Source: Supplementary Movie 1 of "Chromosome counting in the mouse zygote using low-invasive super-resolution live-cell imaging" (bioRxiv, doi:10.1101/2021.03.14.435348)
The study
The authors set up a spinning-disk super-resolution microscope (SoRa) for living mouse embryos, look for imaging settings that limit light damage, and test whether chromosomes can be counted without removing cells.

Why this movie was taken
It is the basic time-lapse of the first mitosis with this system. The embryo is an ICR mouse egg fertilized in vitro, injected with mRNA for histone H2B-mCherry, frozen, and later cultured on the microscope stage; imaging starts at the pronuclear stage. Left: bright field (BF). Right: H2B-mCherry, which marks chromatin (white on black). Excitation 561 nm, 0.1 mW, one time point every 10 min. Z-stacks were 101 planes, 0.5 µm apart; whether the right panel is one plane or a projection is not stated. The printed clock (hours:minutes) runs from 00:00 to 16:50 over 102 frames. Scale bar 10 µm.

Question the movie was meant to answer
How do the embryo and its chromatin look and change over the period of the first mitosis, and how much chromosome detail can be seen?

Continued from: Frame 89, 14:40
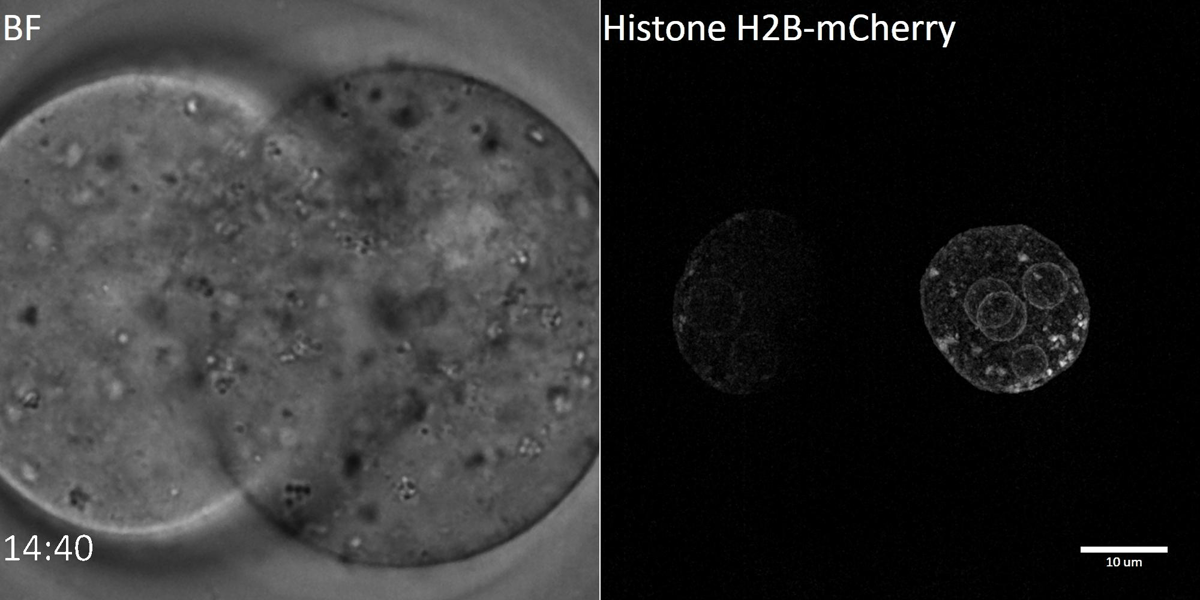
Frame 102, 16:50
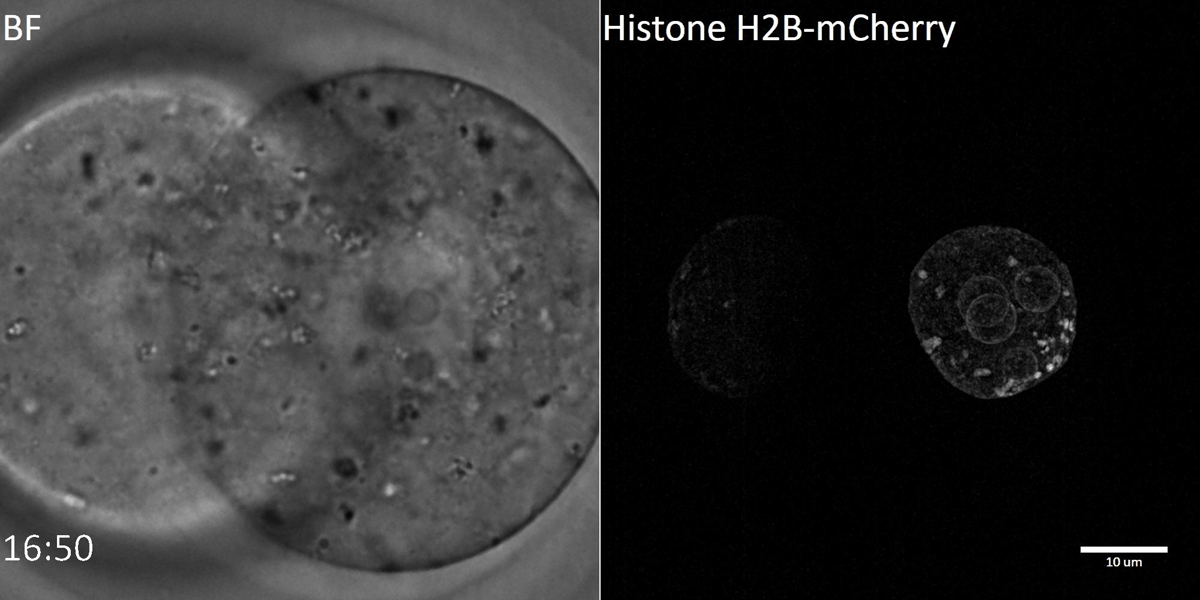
The embryo remains in two-cell interphase as the movie ends, with no condensed threads in either nucleus. The brighter nucleus holds at about 19–20 µm, so import still appears balanced. At nearly 11 hours after anaphase, a normal mouse two-cell embryo would probably be in G2, so a missing second mitosis is not evidence of arrest.

The brighter nucleus's nucleolus precursor bodies keep their sizes and overlapping arrangement. Two regain outlines in bright field from about 15:00, supporting defocus, not disassembly, for their earlier loss. Compact foci stand out as more rounded clumps against dimmer nucleoplasm. Heterochromatin may be consolidating, as in other late two-cell mouse embryos, where pericentromeric repeats begin to regroup into chromocentres (PMC7348780). However, mean H2B-mCherry falls by about a quarter in the brighter nucleus and a third in the dim one, so bleaching outpacing new reporter, or focus, could also produce the contrast. The dim nucleus loses its shells by about 16:10 while keeping a faint rim, probably through depth or bleaching.

No micronucleus is visible, consistent with first-division segregation tolerating this imaging; longer-term developmental competence remains untested here.

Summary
A mouse zygote must segregate two parental genomes packaged in separate pronuclei. Here both pronuclei stayed in interphase, with chromatin shells around nucleolus precursor bodies, until about 03:20. Chromatin became granular first in the smaller pronucleus (03:50–04:00) and then in the larger (about 04:10), but the larger was first to form discrete threads (04:30, against 04:40). Envelopes probably broke down by 04:50, judging by loss of the nuclear outlines in bright field. Spindle forces, inferred because tubulin is unlabelled, then straightened the chromosomes (05:00) and aligned both sets along one midline (05:50). Sister chromatids probably began separating by 06:00 and had clearly parted by 06:10, with the parental sets still largely unmixed. A furrow cut in from 06:20, and chromatin clustered at 06:30 while trailing arms retracted. By 06:50 each daughter had one round nucleus, which grew as nucleolus precursor bodies reappeared; the nuclei moved about 50 µm apart by 07:00–07:10, then came back to about 33 µm by 08:50. The brighter nucleus levelled off at 19–20 µm from about 08:50, and both blastomeres remained in interphase until 16:50. Its H2B-mCherry rose until about 13:00 and then fell. Replication and genome activation cannot be seen with H2B-mCherry.

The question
The movie answers how embryo and chromatin change clearly, and how much chromosome detail is visible partly. It follows interphase (00:00), condensation (03:50–04:40), alignment (05:00–05:50), anaphase and cleavage (06:00–06:30), and two-cell interphase (07:30–16:50). Individual chromosomes are best traced at 04:40 and 05:00, and chromatid threads about 0.7 µm wide at 06:00. Crossings, saturation of the brighter set and the crowded midline prevent a reliable count from this flattened view. The study's companion rotating movie, which matches this embryo at about 05:30–05:40, shows that the underlying z-stack can be segmented into separate chromosomes, so the limit lies in the projection more than in the data. No micronucleus was visible, so this division tolerated imaging, but one embryo without an unilluminated control or second mitosis cannot establish that light damage is absent.

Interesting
The parental chromosome sets stayed side by side from 04:50 to at least 06:10, keeping different brightness. This fits the dual spindles known from other mouse zygotes, which congress each set separately and then align in parallel (reviewed in PMC8563290), and I am fairly confident of the separation, less of the spindle arrangement. Tubulin imaging with parent-specific chromosome labels would test it, and show whether brightness reflects H2B-mCherry loading or depth.

Three long arms trailed from the brighter block of one chromatid set at 06:10–06:20, then retracted before any micronucleus formed. They may be late-resolving entanglements or simply long chromosomes; I am confident they were attached, unsure of the cause. Chromosome-specific labels, staining for ultrafine bridges and mild topoisomerase II inhibition would distinguish these.

New nucleolus precursor bodies looked filled with H2B-mCherry from 06:50 to 07:30 but had dimmer interiors and thin shells by 08:10, one body falling from about 2.3 to 1.5 times a steady nucleoplasm signal between 07:30 and 08:10. Bleaching alone does not explain that. Histone may enter transiently and leave, or shells may thin in projection; my confidence is moderate. Single-plane imaging with a DNA dye and photobleaching recovery would decide.

